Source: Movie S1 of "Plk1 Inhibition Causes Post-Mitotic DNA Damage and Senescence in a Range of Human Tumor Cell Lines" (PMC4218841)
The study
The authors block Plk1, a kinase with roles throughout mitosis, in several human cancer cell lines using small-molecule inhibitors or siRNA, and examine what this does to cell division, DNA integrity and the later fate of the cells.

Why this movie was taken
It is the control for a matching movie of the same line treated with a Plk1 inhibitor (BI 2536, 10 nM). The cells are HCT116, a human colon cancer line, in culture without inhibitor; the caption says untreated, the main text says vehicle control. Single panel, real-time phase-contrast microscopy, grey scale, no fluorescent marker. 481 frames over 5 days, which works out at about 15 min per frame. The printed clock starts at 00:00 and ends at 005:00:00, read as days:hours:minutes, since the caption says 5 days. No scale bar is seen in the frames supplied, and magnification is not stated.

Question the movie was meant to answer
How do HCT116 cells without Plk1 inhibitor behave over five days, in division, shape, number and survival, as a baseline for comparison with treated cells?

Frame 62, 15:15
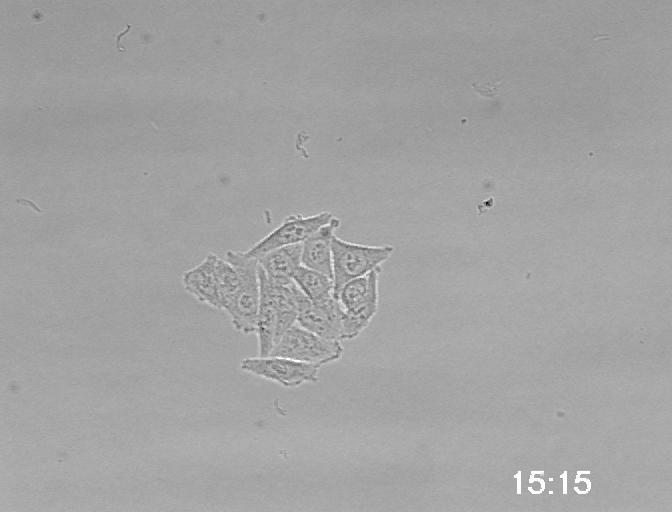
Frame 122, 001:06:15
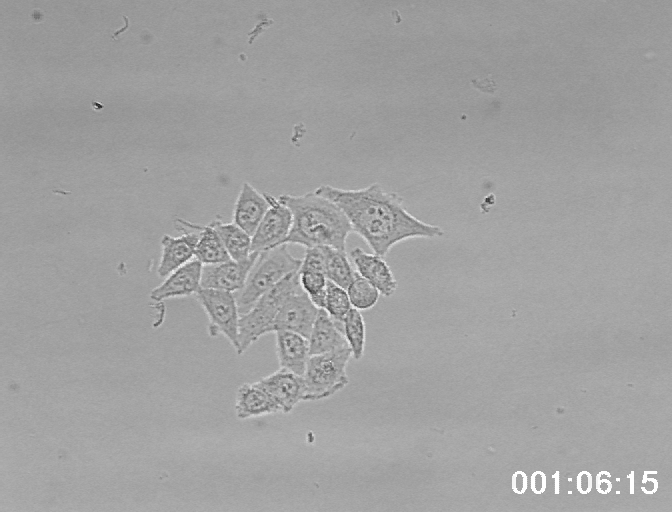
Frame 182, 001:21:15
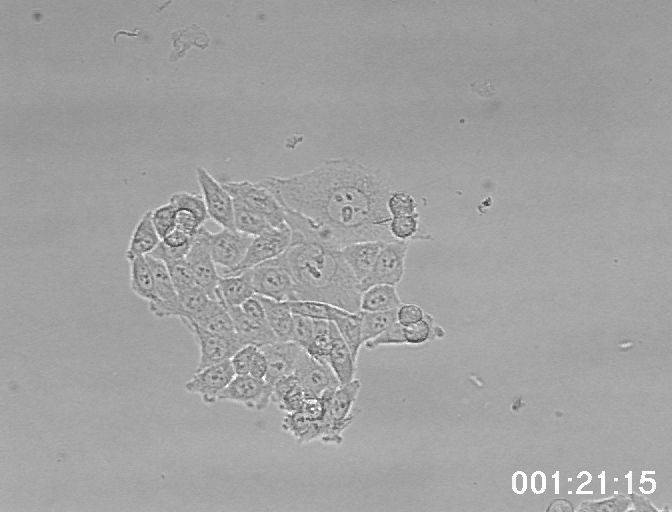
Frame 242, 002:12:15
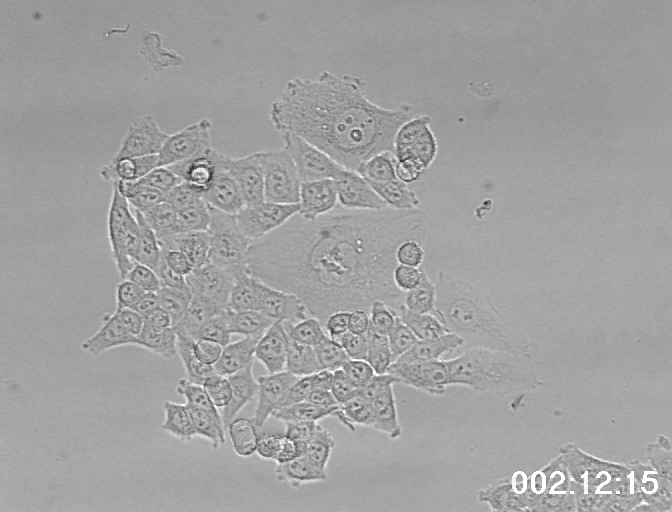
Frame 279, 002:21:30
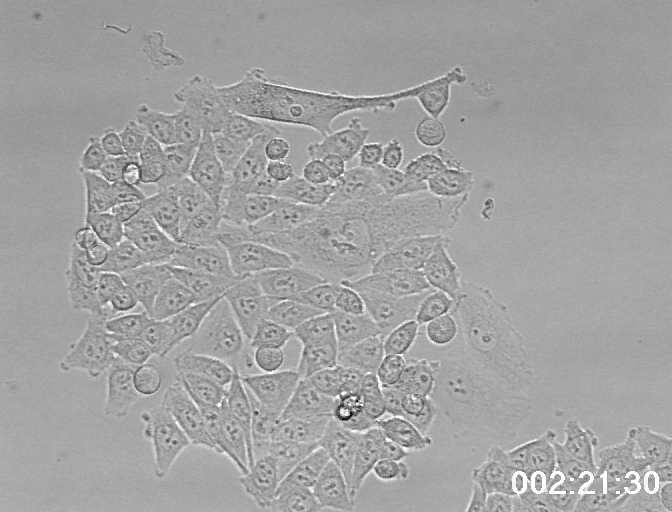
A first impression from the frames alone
Sister cells with opposite fates: one cycles, the other becomes a giant with an enlarged nucleus. By the earlier tracking, the inner giant was born at about 08:00 and its sister divided at about 21:00. The giant itself never rounds before 004:00:15, while its cytoplasm and nucleus enlarge. Such divergence without inhibitor suggests that something unequal happened at or soon after one division, such as missegregation, inherited damage or failed mitotic entry with re-replication. Continued growth is seen; polyploidy and p53-p21 arrest are guesses. It also matters for the study, because large cells seen under Plk1 inhibition have a spontaneous background.

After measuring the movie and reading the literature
One sister divides, the other becomes a giant
In an untreated colon cancer culture, one of two sister cells (1 of 7 sister pairs born early in the film) showed no division for about 88 hours and enlarged its single nucleus about 4.5-fold in area before rounding up and apparently dying, while its sister divided after about 12.5 hours.

Untested first: DNA content, cycle phase and p21 cannot be read from phase contrast, so no mechanism is shown. This is 1 giant of known birth among 14 first-generation daughters (1 of 7 pairs). At least 9 of those 14 are seen dividing by frame 105; 3-4 others could not be assigned.

The lineage holds. The mother rounds, shows an ordinary bipolar anaphase and is two cells at frame 33, 08:00. The upper daughter divides at about 21:00 and one of its daughters about 15 h later. The lower becomes the giant. It has no visible mitosis for about 88 h: in 59 of 59 crops at three-frame spacing over frames 211-385 it is flat with one nucleus, and its bar-and-blob nucleoli persist from about frame 115.

Nuclear area on checked contours goes from 553-621 px2 (frames 60-82) to 2174-2523 (frames 300-372), about 4.5-fold, gradually. Many contours between failed, and ordinary nuclei were compared only by eye. Drift is negligible. The finding omits the end: nucleoli fade, the cell retracts over more than an hour, rounds, blisters and never divides. Attempted mitosis or direct death cannot be separated.

An unequal event at birth is not shown. The mother's rounded size is normal and a single anaphase frame cannot reveal a lagging chromosome. The giant-to-be spread late, but another late spreader's pair both divided. I infer a late-cycle failure (about 50%) because the nucleus looks ordinary until the sister divides and then keeps growing. G1 arrest with hypertrophy (about 30%) stays open. Two other flat cells have small nuclei, so spreading and nuclear growth can separate. Filming stress is also not excluded.

Treated HCT116 are mostly giants, so a spontaneous background matters only modestly. The paper does not describe it, but plots low beta-gal in DMSO HCT116 (Fig 5, S4), score-1 fields in about 39% of control tumours (S6) and very low DMSO damage (Fig 1, S2), the last of which speaks against frequent spontaneous damage.

The nearest paper opened, PMC5364389, reports a damage focus in only one sister in 29% of unperturbed mitoses, although sister p21 is usually correlated. PMC7619399 shows p53/p21-dependent mitotic bypass in stressed HCT116. What remains new is one untreated pedigree with its ending: a new case of a known kind.

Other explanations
1) G1 arrest with hypertrophy (2N senescent-like), about 30%. For: area is not DNA. Against: two other widely spread cells in the field keep small nuclei. 2) Unequal event at the birth mitosis, about 25%, compatible with the main reading as its cause. For: the lower daughter stayed rounded about 3.5 h, its sister under 2 h. Against: another late-spreading daughter (born f37, round at f55-60) is in a pair of which both divide at f87-91; ordinary mother size; no visible bridge, though one anaphase frame cannot exclude it. 3) Ordinary slow 2N-4N cycle: under 10%; 88 h against about 13-15 h. 4) Binucleation, fusion, engulfment: under 5%; single nucleus, and the overlying granddaughter separates at f91-94. 5) Lineage error: about 5%. 6) Missed slippage: about 3%; nucleolar pattern persists. 7) Imaging or culture stress rather than a spontaneous event: cannot be excluded; no unfilmed control. Ending, giant mitosis then death versus direct death: undecided, about 50:50; retraction takes over 1 h, against one to two frames in normal rounding.

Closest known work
Nearest opened: PMC5364389 (passages). Unperturbed cells: 41/142 mitoses (29%) give a 53BP1 focus in only one sister, and focus-bearing cells have longer G1. Same: sister divergence without drug. Differs: hTERT-RPE1 in the passages read, not giants; sister p21 levels are usually correlated (R=0.81), which speaks against divergence as the rule. PMC7619399 (passages): p53/p21-dependent mitotic bypass and endoreduplication, including aphidicolin-treated HCT116; induced, not spontaneous. Abstracts only: PMC9957731 (ovarian giants by asymmetric mitosis, endoreplication, fusion), PMC12316910 (G2 damage and mitosis bypass), PMC13624361 (untreated MDA-MB-468 lineages). Left as new: only one filmed untreated HCT116 pedigree linking a cycling sister, a giant and its end; not found in 6 searches of open titles and abstracts.

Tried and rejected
Automatic nuclear contours rejected where they locked onto nucleoli or dust (f80, f100, most of f150-290, f310). Newborn circle fits visibly off, so no claim on unequal daughter size. Late spreading as an early sign of giant fate: countered by one pair in which both divided. Tetraploid mother: not supported. Fusion, binucleation, missed slippage: not seen. Full fate table for all 14 daughters: incomplete; 3-4 lost in crowding.

